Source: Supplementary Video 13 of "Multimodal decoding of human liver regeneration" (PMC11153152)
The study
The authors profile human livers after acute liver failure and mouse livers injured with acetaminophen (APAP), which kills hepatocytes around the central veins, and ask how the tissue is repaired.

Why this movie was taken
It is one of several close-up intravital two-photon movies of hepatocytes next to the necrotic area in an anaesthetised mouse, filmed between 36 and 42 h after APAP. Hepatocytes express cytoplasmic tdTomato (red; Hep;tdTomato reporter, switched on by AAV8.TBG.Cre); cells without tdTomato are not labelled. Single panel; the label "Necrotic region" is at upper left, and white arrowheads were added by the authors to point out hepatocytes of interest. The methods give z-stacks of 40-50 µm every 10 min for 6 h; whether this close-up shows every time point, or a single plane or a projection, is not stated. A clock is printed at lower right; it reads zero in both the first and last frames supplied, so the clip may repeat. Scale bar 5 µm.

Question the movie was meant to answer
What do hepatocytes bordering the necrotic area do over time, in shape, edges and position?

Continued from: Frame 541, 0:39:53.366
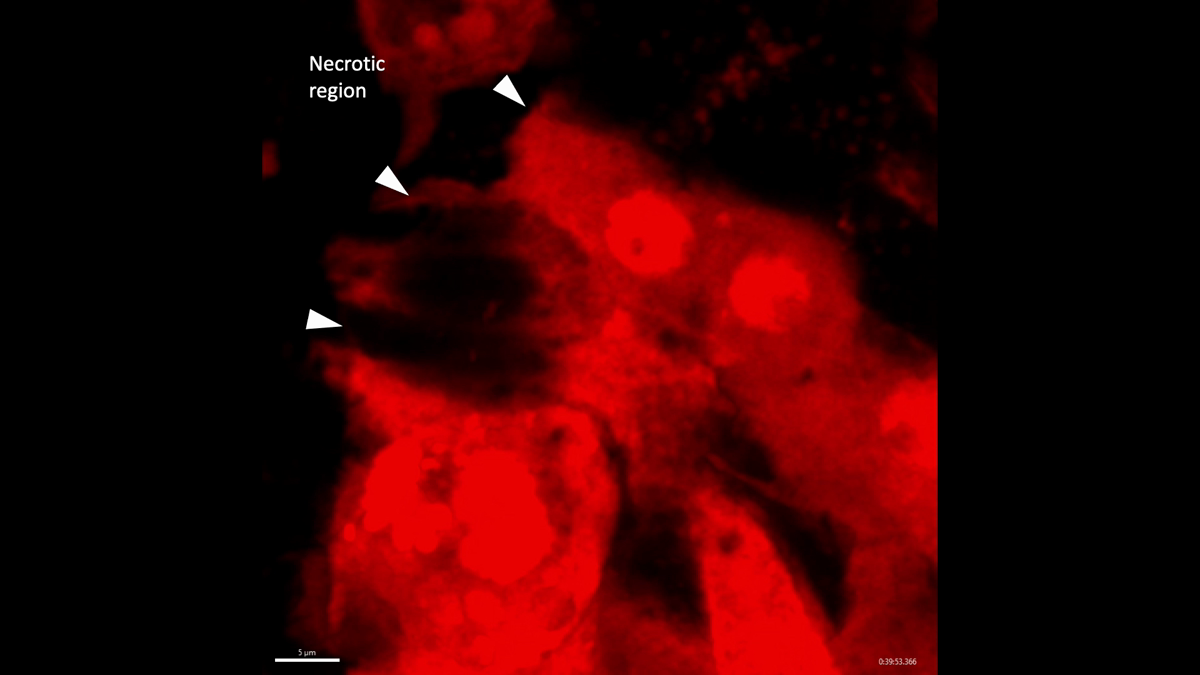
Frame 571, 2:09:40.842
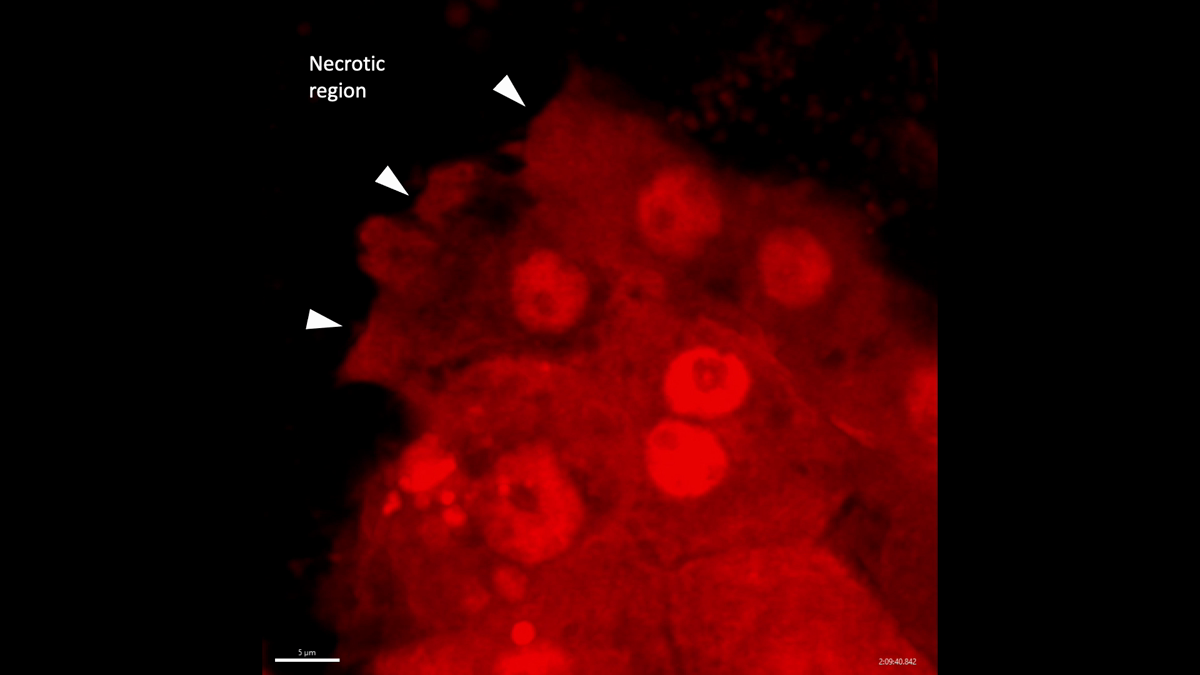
The paired nuclei probably share one cytoplasm. Between 1:20 and 2:10 both are brighter than the nuclei around them, with no seam between them, although both still reach the detector limit, so exact equality cannot be judged yet. A common pool of tdTomato would load both equally, adding to the case for a binucleate hepatocyte, a normal state in liver.

Behind the front row, where this cell meets its neighbours farther from the border, a dim angular pocket about 5 µm across is already open at 1:30 and stays much the same to 2:10. The contact is therefore not loosening; the pocket could be a corner of a sinusoid or a poorly labelled cell. A thin bright sliver on the adjoining boundary by 2:10 may be a membrane fold.

In the lower hepatocyte, the body deep to its nucleus is visible at 1:30, missing at 1:50-2:00 and sharp at 2:10, so it passes in and out of focus. The free edge again reshapes without clear advance.

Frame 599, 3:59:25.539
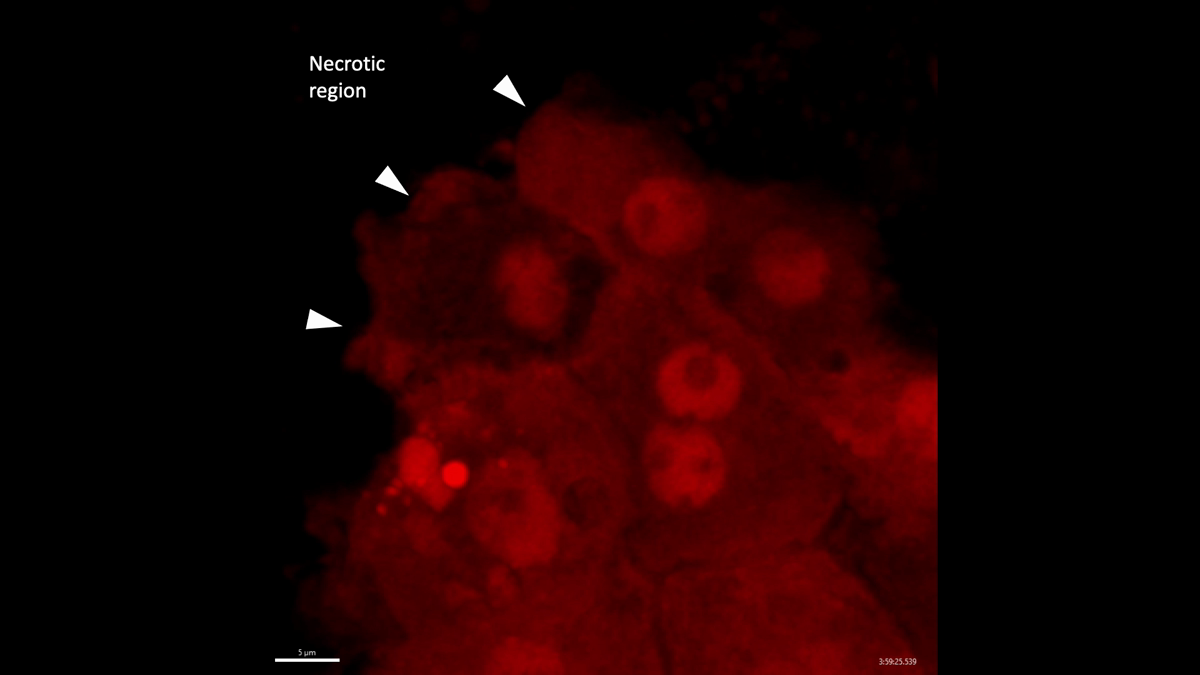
The edge hepatocyte changes shape without the signature of a cell pulled forward by its front. Between 2:10 and 3:59 its nucleus goes from nearly round to a blurred oval, about 1.4 times longer than wide, whose long axis runs roughly parallel to the free edge. Strong traction from the front would more probably stretch it toward the necrotic area. Squeezing within the cell, repositioning of the nucleus away from the dim rear cytoplasm, or nuclear tilt are likelier, and the margin gains no clear ground.

The paired nuclei pass two useful tests: as seams around neighbouring cells become easier to see, none resolves between them, and once out of saturation their brightness agrees within about 3% while other nuclei in the area are at least 10% dimmer. Both strengthen the case for one binucleate hepatocyte.

In the lower hepatocyte, the dark inclusion on the deeper side of the nucleus keeps a steady contrast, about a third dimmer than its surroundings. Its faintly labelled interior fits a vacuole holding some tdTomato better than a pure lipid droplet, though light from adjacent planes could fill it.

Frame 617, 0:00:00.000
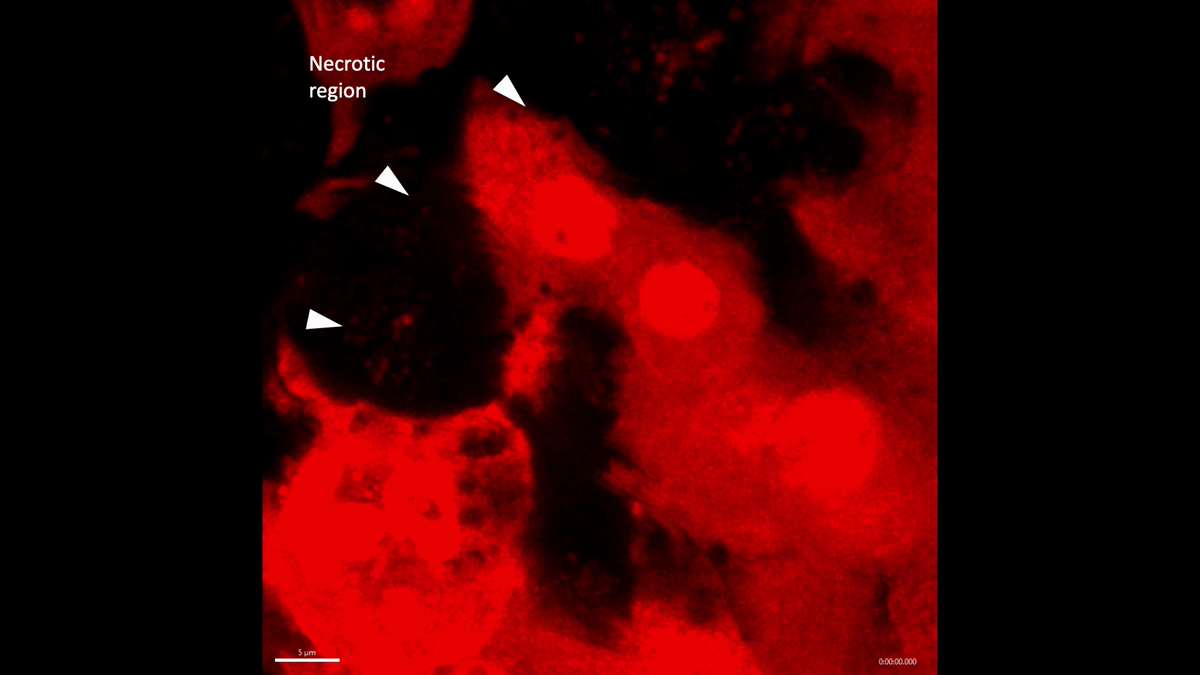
The edge hepatocyte does not return to its earlier shape by the end of the recording (3:59-4:39). Its nucleus stays oval, only slightly rounder, and the dim band of cytoplasm behind it persists. At the front a notch opens from about 4:19 and is about 4 µm deep by 4:39, so this cell is withdrawing part of its edge rather than advancing, while its neighbours' nuclei keep their places. In the lower hepatocyte, the oval body keeps its angular extension until 4:29, after which it is faint, and the vacuole-like inclusion remains. Vesicle remodelling could explain the first, but focal drift could too.

After the restart, the tailed body in the necrotic area is at least 13 µm wide. It has tdTomato through its cytoplasm plus two brighter round inclusions. Reporter spread through the cytoplasm is unlike engulfed material, which would usually sit in discrete compartments, so this is probably a shrunken hepatocyte or hepatocyte fragment; the inclusions could be condensed nuclei. Its tail may be a remaining process or simply the cell's torn edge; whether it is alive at this moment is unknown.

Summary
Surviving hepatocytes beside APAP necrosis must restore an epithelial border, and repair could involve spreading, migration and division. The clip repeats the same 4 h 39 min (29 time points) about twenty times; the repeats are not replicates. From 0:00 to about 1:10 the hepatocytes and the dead debris beside them shift and turn together, which is passive tissue movement. Over the same period cytoplasm and three nuclei come to occupy the round space and channel. Debris in the necrosis changes its pattern until about 1:10 and then largely keeps it, so a change in imaged depth explains most of this filling, though local spreading remains possible. Two other close-ups with identical clocks brighten at 1:10-1:20 and then dim in step. The kymograph agrees: labelled cytoplasm climbs into the space until about 1:20, and the bands then stay nearly level.

From 1:20 to 4:39 the hepatocytes stay joined. Their pointed and lobed front at 2:09 is smoother by 3:59, probably through actin-driven protrusion and retraction, and a notch about 4 µm deep opens in the edge cell's front by 4:39. No border hepatocyte visibly divides.

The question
The movie answers partly. Shape: the tapered hepatocyte's tip thins, and the edge cell's nucleus becomes oval by 3:59 and stays so. Edges: lobes, corners, a spike and a ruffle-like arch remodel after 1:20, which is the clearest finding and fits the ruffling and lamellipodia the authors point out. Position: front-row nuclei ease about 1 µm toward the necrosis by 3:59, but the margin stays within about half a micrometre along most of its length and later retreats at the notch. Active edges are therefore supported; sustained migration is not shown. Closure of the round space before 1:10 is ambiguous. Full z-stacks registered to the debris would separate spreading from refocusing.

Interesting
1. The lower hepatocyte rearranges bright bodies beside its nucleus: one mass loses small bodies by 2:10, and a 2 µm round body separates from it between 2:10 and 2:40 and persists. The kymograph streak of about 2 µm between roughly 1:30 and 2:30 partly includes shared tissue drift. They could be autolysosomes or engulfed debris holding stable tdTomato. Separation is fairly certain; identity is not. LAMP1 or LC3 reporters and a lysosome inhibitor would test this.

2. The cell behind the front row has paired nuclei whose brightness agrees within about 3%, with no seam between them, while the lower hepatocyte's nucleus is larger. Binucleate or polyploid cells may sit at the border without dividing. Binucleation is fairly likely, ploidy speculative. A membrane marker, quantitative DNA staining and EdU would test it.

3. A tailed, labelled body in the necrotic area loses its cytoplasmic tdTomato to background between 0:40 and 0:50, while neighbours keep theirs and two small spots remain in place. It is probably a shrunken hepatocyte or fragment whose membrane ruptured, so cells may still be dying at the wound while others repair it. Confidence is moderate, because a depth change could remove it from view. A membrane-impermeant DNA dye and full z-stacks would test it.

